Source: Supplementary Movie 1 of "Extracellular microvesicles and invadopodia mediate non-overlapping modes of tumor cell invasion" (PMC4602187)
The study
The authors grow invasive human melanoma cells (the LOX line) on gelatin layers of different thickness and stiffness, and examine cell shape, invasive structures, matrix degradation and the signalling involved.

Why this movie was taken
It is the thin, firm matrix condition of a live-imaging pair; the other movie uses a thick, deformable layer. Cells transiently express cytoplasmic mCherry (red/orange, fills the cell body; cells that did not take up the plasmid would not be red). The matrix is a thin layer of FITC-labelled gelatin (green) on glass; local loss of green is read as loss of matrix. No drug treatment is stated. Single panel, spinning-disk confocal. Images are stated to be 30 s apart, and the printed clock runs from 0.0 to 663.0 min (about 11 h); many consecutive frames in the file look identical. No scale bar is visible in the frames supplied. The bright green elongated object is not identified in the paper.

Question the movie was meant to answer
How do the cells look and move on a thin, firm gelatin layer, and what, if anything, happens to the matrix around and beneath them?

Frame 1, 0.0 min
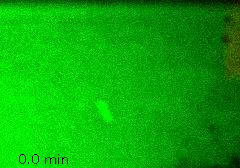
The system is a pair: an invasive LOX melanoma cell and the thin, firm sheet of FITC-gelatin it must adhere to and may digest. In other work, invasive tumour cells grip such matrix through integrins and build invadopodia, actin-rich protrusions on the underside where the membrane protease MT1-MMP accumulates and degrades matrix (PMC3667784). Gelatin cut there loses its fluorescent fragments, so a persistent dark patch records past proteolysis, while mCherry shows where the cytoplasm is now. A firm layer resists pulling, so the experiment asks whether the cell spreads, crawls and digests its way across, and whether matrix loss follows its path.

At time zero most of the gelatin is unbroken and free of labelled cells; the enlarged region shows only grain, with no discrete holes. One mCherry-positive cell is cut off by the margin, with too little of it in view to judge shape, polarity or movement. Small dark spots lie beside it and farther along the same side, possibly matrix already degraded before recording, though coating defects or unlabelled cells could explain them. The broad dimming toward that side may be uneven illumination or coating, so I would not read it as digestion. The bright rod is unidentified, perhaps a gelatin aggregate, and offers a landmark.

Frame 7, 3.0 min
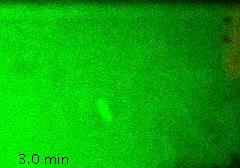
Over these three minutes the cell and its gelatin show no clear change: the mCherry-positive cell holds its place at the margin, and the open gelatin stays continuous, with only grain in the enlarged region. That fits the biology. In other work, melanoma cells on gelatin crawl at about 0.2 µm per minute, and their invadopodia last from minutes to hours (PMC10006204), so adhesion turnover or protease delivery could be under way without showing yet. The cell's edge looks slightly less straight, but this is within frame-to-frame variation and does not establish a protrusion.

The two dark spots at the cell's edge persist, as lost matrix would, though they neither grow nor multiply measurably, so active digestion remains unproven. The isolated spot farther away is harder to see now, but its place stays about 10 to 15% dimmer in FITC than the gelatin around it; the first frame probably exaggerated it. It is therefore a weak, lasting dim patch, either shallow earlier loss or thin coating, and not gelatin that has refilled.

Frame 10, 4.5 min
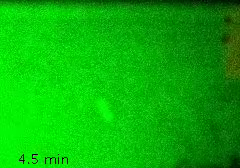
Over these ninety seconds neither the melanoma cell nor its matrix visibly changes: the mCherry-filled cytoplasm ends at the same boundary, with no sustained protrusion or retraction, and the gelatin ahead of it stays continuous. A cell resting on established adhesions would look like this, but so would one crawling too slowly to register in so short a time, and cytoplasmic mCherry cannot show adhesions or invadopodia turning over beneath it.

The two dark spots at the cell's edge remain in the same places without clear enlargement. Their persistence makes noise unlikely and fits matrix lost earlier, although a coating defect would persist just as well. The FITC signal far from the cell is slightly brighter while the rod looks softer, so a small focus or illumination shift is more likely than any change in the gelatin; proteolysis would remove signal, not add it.

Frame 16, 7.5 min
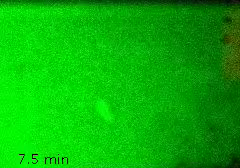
The melanoma cell may be starting to extend its margin over the gelatin. Between 4.5 and 7.5 min the mCherry boundary beside and beyond the lower dark spot moves about a twentieth of a rod length toward the open matrix, most of it by 6.0 min, while the part beside the upper spot only wavers. At 7.5 min the lower spot, which already held a little mCherry, shows more of it while staying low in FITC. That is what cytoplasm lying over a patch of missing gelatin would look like, and actin-driven spreading of the edge could bring it there. The step is small and video compression makes the cell's edge blocky, so a protrusion needs later frames to confirm it; the rod moves far less, so drift does not explain it.

If the overlap is real, it makes an unlabelled neighbouring cell a less likely cause of the lower spot, but it does not separate earlier proteolysis from a coating defect. Neither spot clearly enlarges, and the gelatin away from the cell remains continuous, so no new digestion is evident.

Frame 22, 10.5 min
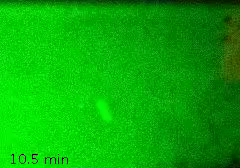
The melanoma cell is beginning to creep onto the open gelatin, but only along the part of its edge farthest from the dark spots. That stretch gains about a twentieth of a rod length over these three minutes and has gained a little over a tenth since the recording began, adding up from frame to frame as a slow protrusion would. The part beside the spots tilts back at 9.0 min and shows no net advance. The rod barely moves, so stage drift does not explain the difference; each single step is within the blockiness of the compressed edge, and only the accumulated shift is convincing. Actin-driven spreading led from one corner of the cell would look like this.

The lower spot loses part of the mCherry that appeared at 7.5 min, so cytoplasm may have wavered over its rim without covering it steadily. Both spots remain low in FITC without clear growth, and the gelatin in the open area is still continuous. If the cell is digesting matrix beneath itself, ten minutes has not been long enough to show it.

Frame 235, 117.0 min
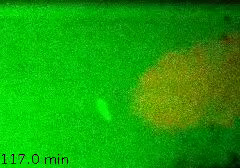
The melanoma cell has crawled out over the open gelatin, its broad, rounded front moving about three to four rod lengths in 106 minutes. The front is still advancing at close to its average pace between 106.5 and 117 min, which suggests sustained migration. Actin polymerisation at the front, anchored by new integrin adhesions, probably drives it, although mCherry shows only the cytoplasm.

The rod has barely moved as the cell nears it, so if it is embedded, the sheet there is resisting the cell's pull, as a firm layer should. Allowing for bleaching, gelatin under the cell keeps its starting FITC within a few percent, even where it has been covered for close to an hour. The cell is therefore advancing without first clearing its path, and the dimmer FITC farther back is the original unevenness.

On the way the cell spread across both dark spots, then withdrew from the upper one by about 90 min; the lower one now lies at its edge. Both kept the same place and much the same depth while covered and after, so neither an unlabelled neighbour nor new digestion explains them. Earlier digestion or coating defects remain possible.

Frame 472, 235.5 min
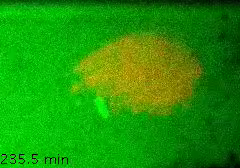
The melanoma cell has now brought its rear along too, so this is true whole-cell migration rather than spreading. The move came in stages. From about 120 to 165 min the front paused while the cell swelled sideways past the rod and then drew in again, held at the back by a tapering tail that still reached the margin. The front then moved on, the tail let go at about 185 min, and the rear came forward nearly two rod lengths by 210 min, as expected if rear adhesions release and actomyosin contraction pulls the back in. The cell is now one compact body, about five rod lengths long and three wide. The front gained a little over two rod lengths in 118 minutes; it has become tapered, with thin processes that passed either side of the rod at about 207 min. Over the last ten minutes the front edges forward while the rear holds still.

The vacated gelatin keeps its FITC, with no cleared trail. Beneath the rear of the cell, though, one small patch has become about 13% dimmer than its surroundings, having been level with them at the start, and FITC under much of the body is down by a few percent. This could be the first sign of digestion. Both dark spots remain behind. The cell overlaps the rod's end without clearly displacing it, consistent with firm matrix.

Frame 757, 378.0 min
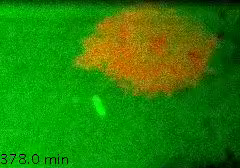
The melanoma cell has stopped making net headway and is probably digesting the gelatin it sits on. It first sent thin processes ahead, at about 246 and 283 min, the longer reaching roughly a rod length beyond its 235.5 min position, and withdrew them. Between 285 and 360 min the whole front pulled back about two rod lengths while the rear spread most of a rod length toward the lower dark spot. After 375 min a pointed protrusion restores the front nearly to where it was. Overall the cell has moved about one rod length sideways, away from the rod, and covers nearly a fifth more gelatin. Loss of polarity, or stronger adhesion at several places, could cause this.

Meanwhile FITC has fallen steadily beneath the body. The rear patch has deepened from about 13% to 25% below its surroundings, and a second, central patch, barely detectable at 235.5 min, now stands about 20% below. Fainter dips and a broader dimming of roughly 10 to 15% lie around them. Untouched gelatin shows no such extra loss once bleaching is allowed for, so invadopodia clearing matrix through MT1-MMP is my leading guess; uncovering by the cell will test it. The vacated gelatin beside the rod keeps nearly all its FITC, so the loss follows the cell body.

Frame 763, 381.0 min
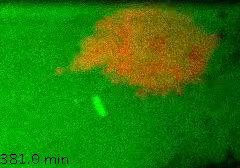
The melanoma cell is extending its front as a fine process and still sits over fading gelatin. By 379.5 min an mCherry-positive bead lies ahead of the pointed front, nearly a rod length beyond its earlier tip. By 381 min a faint thread seems to join it to the cell and continue past it. Actin bundles pushing out a filopodium-like process would suit this speed and shape, and the bead is probably a pocket of cytoplasm. The cell body makes no comparable advance.

A one-frame jump in FITC brightness at 379.5 min, not shared by mCherry and too brief and widespread to be a matrix change, gives a partial test: the rear patch and, less strongly, the central patch stay darker than the rest of the body, as do the two old spots beyond it. This strengthens local FITC loss there, with invadopodial proteolysis the likely cause. The shallower dips elsewhere disappear because that frame is saturated, so it cannot show whether they are real; in the ordinary frames they remain up to about 10% below their surroundings. Neither main patch clearly enlarges in three minutes, which is too short for loss this slow, and the surrounding gelatin stays continuous.

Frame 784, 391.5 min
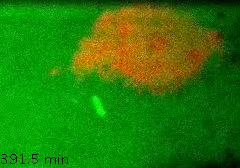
The melanoma cell has stalled but stays active at its edges, probably testing the gelatin without building adhesions strong enough to pull its body forward. The fine front process stays out, but its bead only wavers over about a fifth of a rod length and the faint thread beyond it is no longer visible. The cell has not moved up behind it: the pointed front is blunter and broader. Along the side facing the rod, small lobes of cytoplasm come and go within minutes, as actin-driven ruffles would, although compression exaggerates the ragged outline.

At the rear, the cell appears to spread slightly over the lower dark spot by 391.5 min; mCherry there with little FITC suggests a real gap in the gelatin, made by the cell or not.

The central and rear patches beneath the body stay put while the margin shifts, supporting local matrix loss. The central patch's outline flickers without sustained growth, so any invadopodial digestion is slow. Nearby exposed gelatin remains intact.

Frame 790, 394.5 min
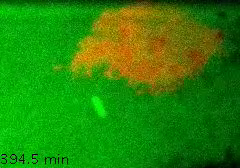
The melanoma cell is pulling back or thinning part of its leading margin on the side facing the rod, while its body stays put. The lobes there lose mCherry by 393.0 min, and by 394.5 min a notch about half a rod length wide opens between short remaining fingers of cytoplasm. Weakly attached ruffles folding back under actomyosin tension would work this fast. A very thin lamella could still cover the notch, since it would hold too little mCherry to see.

The notch offers a small test of digestion: the gelatin showing there keeps its FITC, with no sharp hole, so this part of the margin touched the matrix without visibly clearing it. The front process persists but is fainter, and its bead sits slightly nearer the cell, within its earlier wavering.

At the rear, mCherry creeps a little farther over the lower dark spot. The central and rear low-FITC patches remain without growth, though the central one changes outline and is less distinct, so digestion there is still an inference.

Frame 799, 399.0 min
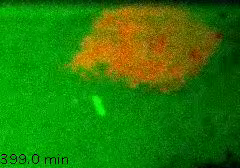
The melanoma cell is withdrawing its front process while its body holds its place, so this probe has not led to forward movement. The bead stays out at 396.0 min, but by 397.5 min the process has become a short continuous point, and by 399.0 min its visible tip is almost half a rod length closer to the cell. Loss of actin support with weak attachment would explain this, although thinning below mCherry detection could contribute. On the side facing the rod, a finger reaches out at 396.0 min and is gone ninety seconds later; wisps of cytoplasm then reappear across the notch, typical of ruffling.

At the rear, cytoplasm thins from the flank, leaving a sharper point over the lower dark spot, perhaps a lasting adhesion there. The uncovered flank shows no sharp hole. The central and rear low-FITC patches stay in place; the central one is distinct again after flickering, so its earlier fading was not gelatin changing. Neither clearly grows, leaving active digestion unproven.

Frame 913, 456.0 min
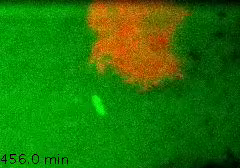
The melanoma cell has withdrawn from both ends of its old axis and turned, and its rear has uncovered a real hole in the gelatin. The rear point first stretched a little farther over the lower dark spot, let go after about 413 min and drew in one to two rod lengths by about 435 min; the front drew back a little under one, and the body now runs out of view at the nearest margin. Adhesion release and actomyosin contraction probably did this, so any adhesion at the rear point was not lasting.

The rear low-FITC patch stayed exactly in place and, free of mCherry since about 435 min, is still about 30% below its surroundings. That passes the uncovering test: the patch is not overlying cytoplasm. The site was level with its surroundings at the start, began to dim while the cell was settling and deepened under it, so local proteolysis, probably by invadopodia, is now the best explanation, though these markers show neither.

The loss is not only focal. Gelatin vacated along the body's rod-facing flank, beyond the rod toward the rear, has kept about 83% of its starting FITC once bleaching is allowed for, while gelatin next to the rod has kept nearly all of it. The central patch remains covered and has deepened to about a third below its surroundings. Over the last ten minutes only small ruffles facing the rod come and go.

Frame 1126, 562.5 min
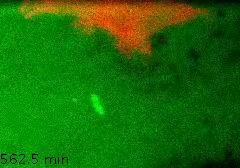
The melanoma cell has pulled back further, uncovering the central patch as a second focal hole in the gelatin. Its front has retreated about one and a half rod lengths while its body spreads along the margin into a triangle with two long arms. The longer arm is actively extending: since about 510 min it has reached out nearly two rod lengths over gelatin the cell had not touched. Adhesions along the arms probably anchor the cell as actomyosin contraction draws in the old front, though a labelled neighbour out of view could contribute to the longer arm. In the last ten minutes thin fingers also come and go.

The central patch deepened while cytoplasm covered it and is now uncovered at a little over half the FITC of its surroundings, so thicker cytoplasm no longer explains it; local proteolysis, probably by invadopodia, does. Faint mCherry flickers inside it, perhaps a thin process still reaching in, or compression. The rear hole also stays dark, as lost matrix should.

The gelatin just vacated from under the body is mottled and has lost more than a quarter of its FITC beyond the general bleaching. That loss built up while the cell lay over it and stopped as the cell withdrew, and the area was even at the start, so shallow digestion is a better explanation than uneven coating or bleaching.

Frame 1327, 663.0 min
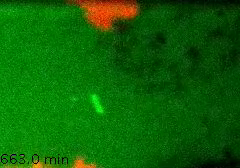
The melanoma cell is withdrawing from the matrix it occupied, leaving a third deep hole. Its front retreats a little over one rod length and both long arms are gone, the one on the side of the old holes releasing abruptly at about 598 min; adhesion release and actomyosin contraction probably drive this, though much of the body may now lie out of view. Over the last ten minutes a small lobe beside the new dark patch gradually withdraws. This site lost FITC steadily under the cell, from about 25% below its surroundings at 562.5 min to about 40% now, so it is not just the shadow of retreating cytoplasm; the faint mCherry left there could be a thin process or out-of-focus cytoplasm.

The central hole has lost its mCherry flicker and, like the rear one, stays dark without refilling. Between the holes the vacated gelatin is pitted with a dozen or so shallower dips where none was detectable at the start. Its dimming has stopped now that the cell has left, and gelatin beside the rod stays strong. That favours shallow digestion as well as focal, probably invadopodial, proteolysis over coating or bleaching. The rod's steadiness argues against gross pulling.

A second mCherry-positive area, probably another cell, appears at the opposite margin from about 600 min, at first intermittently, and reaches in with fluctuating lobes, too little visible to judge its path.

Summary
Invasive melanoma cells move by gripping matrix through adhesions, pushing out actin-driven fronts and contracting their rear; in other work, invadopodia beneath tumour cells degrade matrix with MT1-MMP (PMC3667784). Here the mCherry-positive cell began by creeping along one part of its edge, then crawled onto intact gelatin with a broad front. After a pause (about 120–165 min) its tail let go near 185 min, and by 210 min it had brought its rear along as a compact body, leaving no cleared trail. It then lost net headway: thin front processes at about 246, 283 and 381–396 min were all withdrawn, and the cell spread sideways. From roughly 210–240 min onward, FITC fell progressively beneath the body, broadly and at focal sites. The cell then turned and retreated, uncovering the rear hole by about 435 min, the central one by 562.5 min and a third by 663 min, set in dimmed, pitted gelatin. Local proteolysis, probably by invadopodia, is the best explanation, although the movie labels neither.

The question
The movie answers this partly. On thin, firm gelatin the cell is broad and spread, migrates as a whole until about 210 min, then stalls, probes and withdraws. Matrix loss beneath it is well supported. The rear site was level with its surroundings at the start, 13% below at 235.5 min, 25% below at 378 min and about 30% below when uncovered. The central site went from 2% below at 235.5 min to about 20% at 378 min and nearly half by 562.5 min; the third followed. Once bleaching is allowed for, gelatin covered for less than 150 min lost essentially nothing, while gelatin covered for more than 350 min lost about a quarter. The broad loss stopped once the cell left, so bleaching and uneven coating do not explain it. The cell did not clear its path before advancing. In the companion thick-layer movie, a rounded, blebbing cell leaves tracks within minutes with bright FITC at their rims; no such rims form here, and the rod and older dark spots share one slow drift, so gross pulling or pushing is not apparent. Proteases, invadopodia and stiffness itself cannot be judged from this movie, nor can one well-seen cell represent the population.

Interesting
First, digestion appears to set in as migration ends. While the cell's centre moved about 0.6–1.2 rod lengths per half hour, covered gelatin lost at most about 1% of its FITC in that time; after about 210 min the cell slowed and the loss rose to about 2–3%, although some areas had already been covered for two hours. In other melanoma cells, migration slows while invadopodia are active (0.18 against 0.23 µm/min, PMC10006204). I am confident of the loss and moderately so of the link, since time in contact also grew. Cortactin and FITC imaging in many cells, with and without an MMP inhibitor, would test it.

Second, contact time alone does not set the loss. One patch covered for about 390 min kept some 94% of its FITC, while another, covered for about 420 min, kept about 65%. The difference is clear; its cause is a guess, perhaps invadopodia confined to one zone of the underside. Imaging the nucleus, cortactin and MT1-MMP together would test this.

Third, the stalled cell kept sending out thin front processes that failed to lead the body, which could mean weakly anchored protrusion. The margin had already shown such processes from about 132 min, so raggedness alone does not mark the stall. My confidence in the cause is low; live actin and paxillin imaging, with Rac or myosin perturbation, would test it.

